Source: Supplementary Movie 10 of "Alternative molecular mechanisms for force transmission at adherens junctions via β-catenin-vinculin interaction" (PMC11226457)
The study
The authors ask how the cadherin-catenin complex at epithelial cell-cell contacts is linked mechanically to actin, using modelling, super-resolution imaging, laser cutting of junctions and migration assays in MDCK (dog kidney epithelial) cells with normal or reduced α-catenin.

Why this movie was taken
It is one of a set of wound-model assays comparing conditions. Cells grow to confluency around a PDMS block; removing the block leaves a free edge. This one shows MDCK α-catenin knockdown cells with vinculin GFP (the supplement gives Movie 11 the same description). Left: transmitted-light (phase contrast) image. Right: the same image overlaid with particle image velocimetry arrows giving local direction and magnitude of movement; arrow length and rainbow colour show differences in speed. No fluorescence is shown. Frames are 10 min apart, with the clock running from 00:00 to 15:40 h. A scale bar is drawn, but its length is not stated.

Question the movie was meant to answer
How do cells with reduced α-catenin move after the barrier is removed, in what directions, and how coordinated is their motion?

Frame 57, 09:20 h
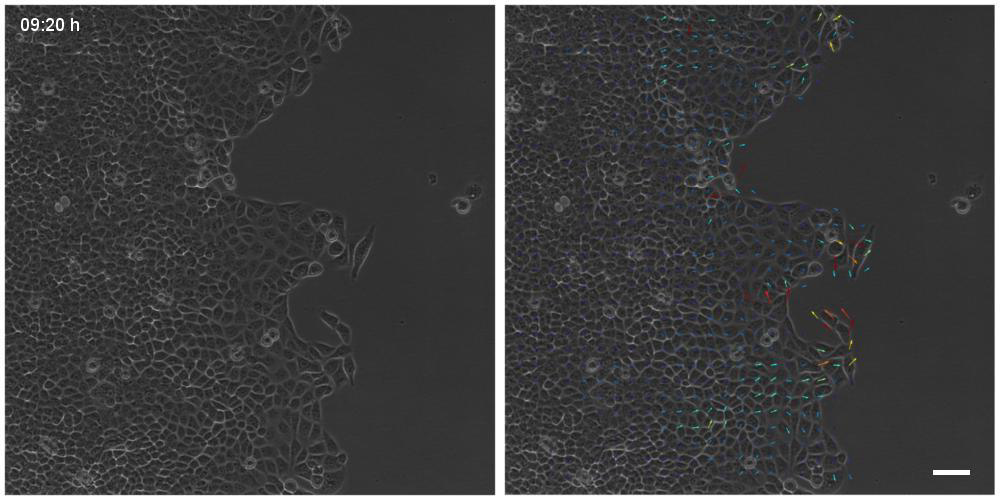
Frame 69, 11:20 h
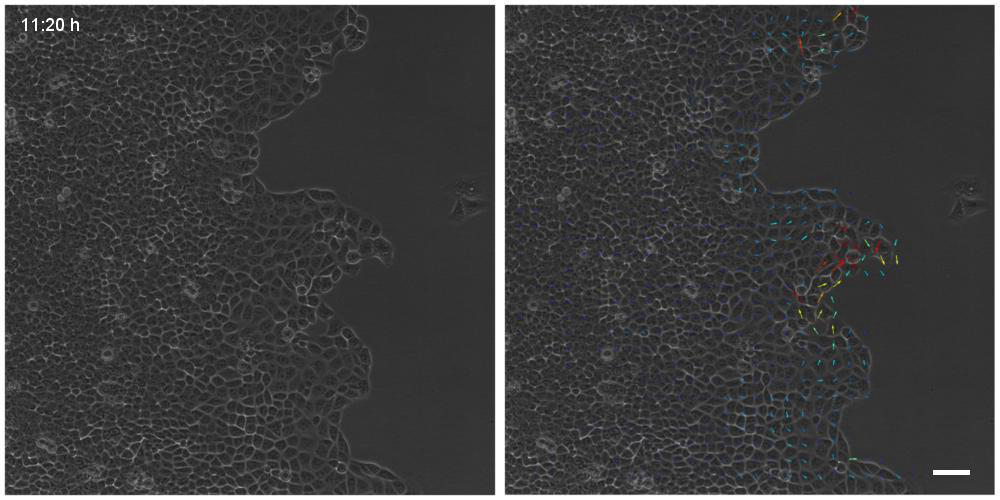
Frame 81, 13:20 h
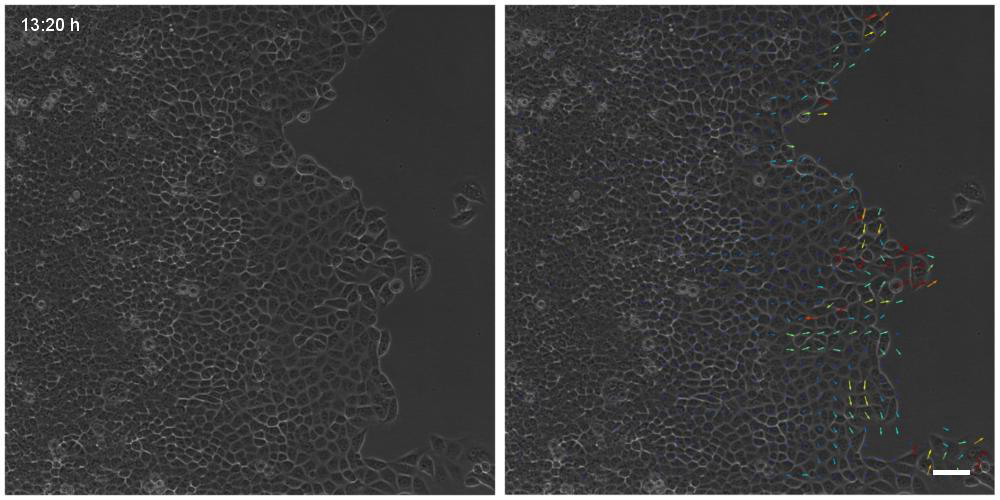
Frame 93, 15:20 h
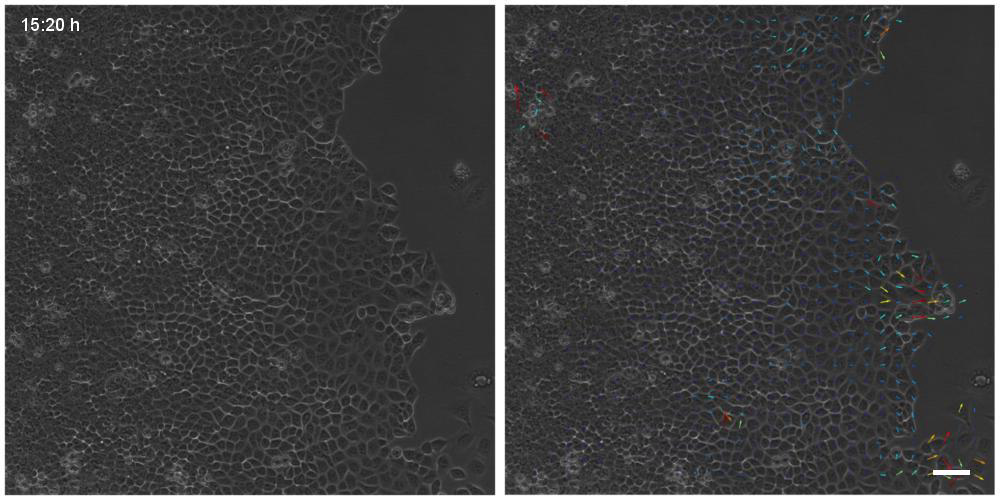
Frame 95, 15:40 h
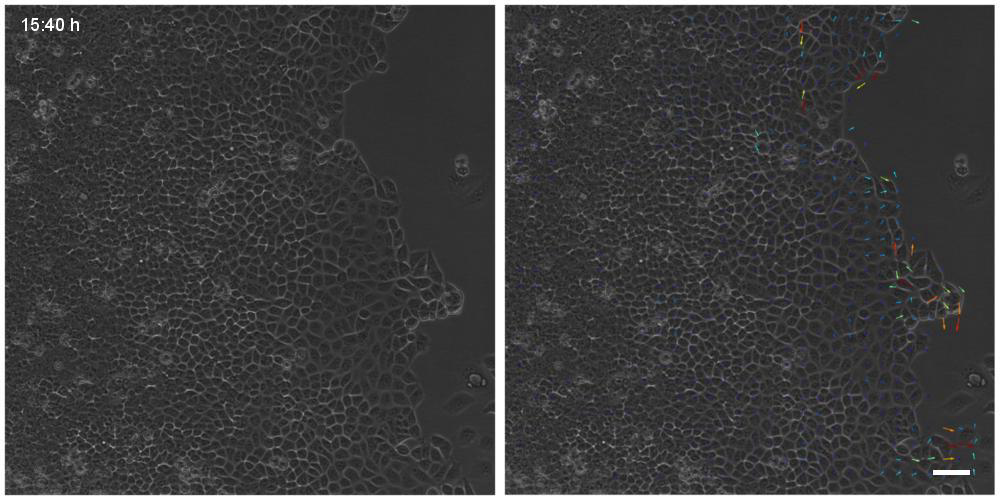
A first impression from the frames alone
Isolated cells stay rounded far longer before dividing than cells of the finger group. One isolated cell is spread at 08:00, round at 08:30, 08:50, 09:20, 09:50 and 10:10, and divides around 10:10-10:20, so it stays round for at least about 100 min. Another is spread at 13:20, round at 13:50, 14:10, 14:40 and 15:10, and appears as two apposed bodies by 15:40. In contrast, the detached outer finger cell rounded at 05:30 and divided by about 05:50, and the cell in the finger's chain was round at 07:50 and double at 08:00. MDCK mitotic rounding usually lasts under about an hour (established knowledge). A prolonged round phase in cells without neighbours could mean delayed mitosis when junctional cues or firm adhesion are missing, which α-catenin loss might worsen (inference). Alternatives are stress, light damage, or rounding that began before mitosis for another reason. There are only two slow cases and two fast ones.

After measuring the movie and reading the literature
Two clump cells stay round unusually long
In one small clump of cells stranded ahead of a healing cell sheet, two cells stayed ball-shaped for 10-12 frames before one certainly and one probably divided, against 1-5 frames in 22 other apparent divisions, but a cell at the sheet edge did much the same, so missing neighbours cannot be named as the cause.

The claim needs three tests that this movie cannot give: chromatin to time mitosis, dividing cells with no neighbours, and stray divisions in control cells. I searched control Movie 9 twice and found no readable division. One measurement also went against the claim: a cell at the sheet edge, with neighbours, stayed round or blebbing for about 11 frames before two bodies were seen.

What is seen. A cell usually rounds into a bright ball, splits, and flattens. Cell A rounds between frames 49 and 50, stays round to frame 61, and cleaves in 62-63 into two spreading daughters. Cell B is round in frames 83-92, blebs, and is a two-body figure when the movie ends. So one division is certain and one probable. In 22 of 22 comparator divisions, 16 here and six in Movie 11, the tracked round run was 1-5 frames, median 2. I chose readable short tracks at low background, so slow divisions in the dense sheet would be missed. Minutes are uncertain because caption and Methods disagree (10 or 20 min), but the frame ratio stands.

What the first reader had wrong. A and B are not isolated or independent. They are partners of one floating body that lands by frame 2 and becomes two cells. A touches B, and B lies beside A's daughters. This is one clump. Loosely attached cells elsewhere, including the chain cell, were quick, though they had some neighbours.

A ball shape is also not proof of mitosis here. Many sheet rings last hours with no division seen, and one free-space cell rounded and respread.

What is untested. My best guess is a delay peculiar to this clump, perhaps from floating, damage or altered ploidy; ring sizes are only slightly larger. Early rounding with normal mitosis, or too little contact, remain possible. A specific role of α-catenin has no support: knockdown edge cells are mostly fast and there is no control timing. Movie 11 may be the T12 condition despite its caption.

Known work. The source paper plots only migration direction and speed (Fig. 4i-j, Supplementary Table 7). The nearest paper opened reports longer mitosis in low-density mammary cells, about 98 versus 62 min. What is left as new is one clump with an unexplained long round phase, which I score low.

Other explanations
(1) Rounding began before mitosis, or blebbing/stress held cells round, with normal mitosis (about 25%). FOR: the edge cell, respreading cell, long non-dividing rings, B's blebbing. AGAINST: A rounds abruptly and cleaves.
(2) Too little epithelial contact lengthens mitosis (about 20%). FOR: low-density MCF-10A, about 98 versus 62 min (PMC10729819). AGAINST: A and B touch clump-mates; the chain cell and four loose-group cells are fast; the edge cell with neighbours is slow. Fast loose cells had some neighbours too, so this is not excluded.
(3) α-catenin loss specifically slows mitosis off the sheet (under 5%). AGAINST: 22 fast divisions in the two KD movies; no control division for comparison.
(4) Imaging damage alone: not favoured, since cells under the same light are fast.
(5) B is dying: open, movie ends.

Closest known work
Nearest: PMC10729819 (opened): low-density non-polarised MCF-10A cells take about 98 versus 62 min from nuclear envelope breakdown to cytokinesis. Same direction; theirs is chromatin-timed in many cells, another line, no α-catenin knockdown. What would be new here is only a several-fold long round phase in one knockdown clump, with cause unknown. PMC9030014 (opened): non-adherent or FAK-inhibited fibroblasts delayed in early mitosis. PMC7617330 (opened): E-cadherin tension sets G2 length, not round-phase length. PMC11744050 (opened): α-catenin phosphorylation restrains apical rounding in MDCK; shape, not duration, in passages read. PMC4696517 (opened, keyword search empty; abstract): MDCK rounding under confinement. PMC10620154 (abstract only): light prolongs mitosis.

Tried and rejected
First ring template off-centre and rebuilt. Automatic ring duration rejected as a mitosis measure: many long rings never visibly divide. Daughter-of-A identity for the second cell judged unlikely (3.5 h after birth, full size). Ploidy or size: weak, diameters nearly overlap. Control timing in Movie 9: attempted twice, no readable division. The claim that only stray cells are slow: rejected by the edge cell. Failed seeds in a check (B; edge frame 62) and the lost crop of a check were not used. A cell dividing at frame 51 was round about 3 frames (48-50); the later 'fused' look in its track came from the tracker jumping to a neighbouring ring.

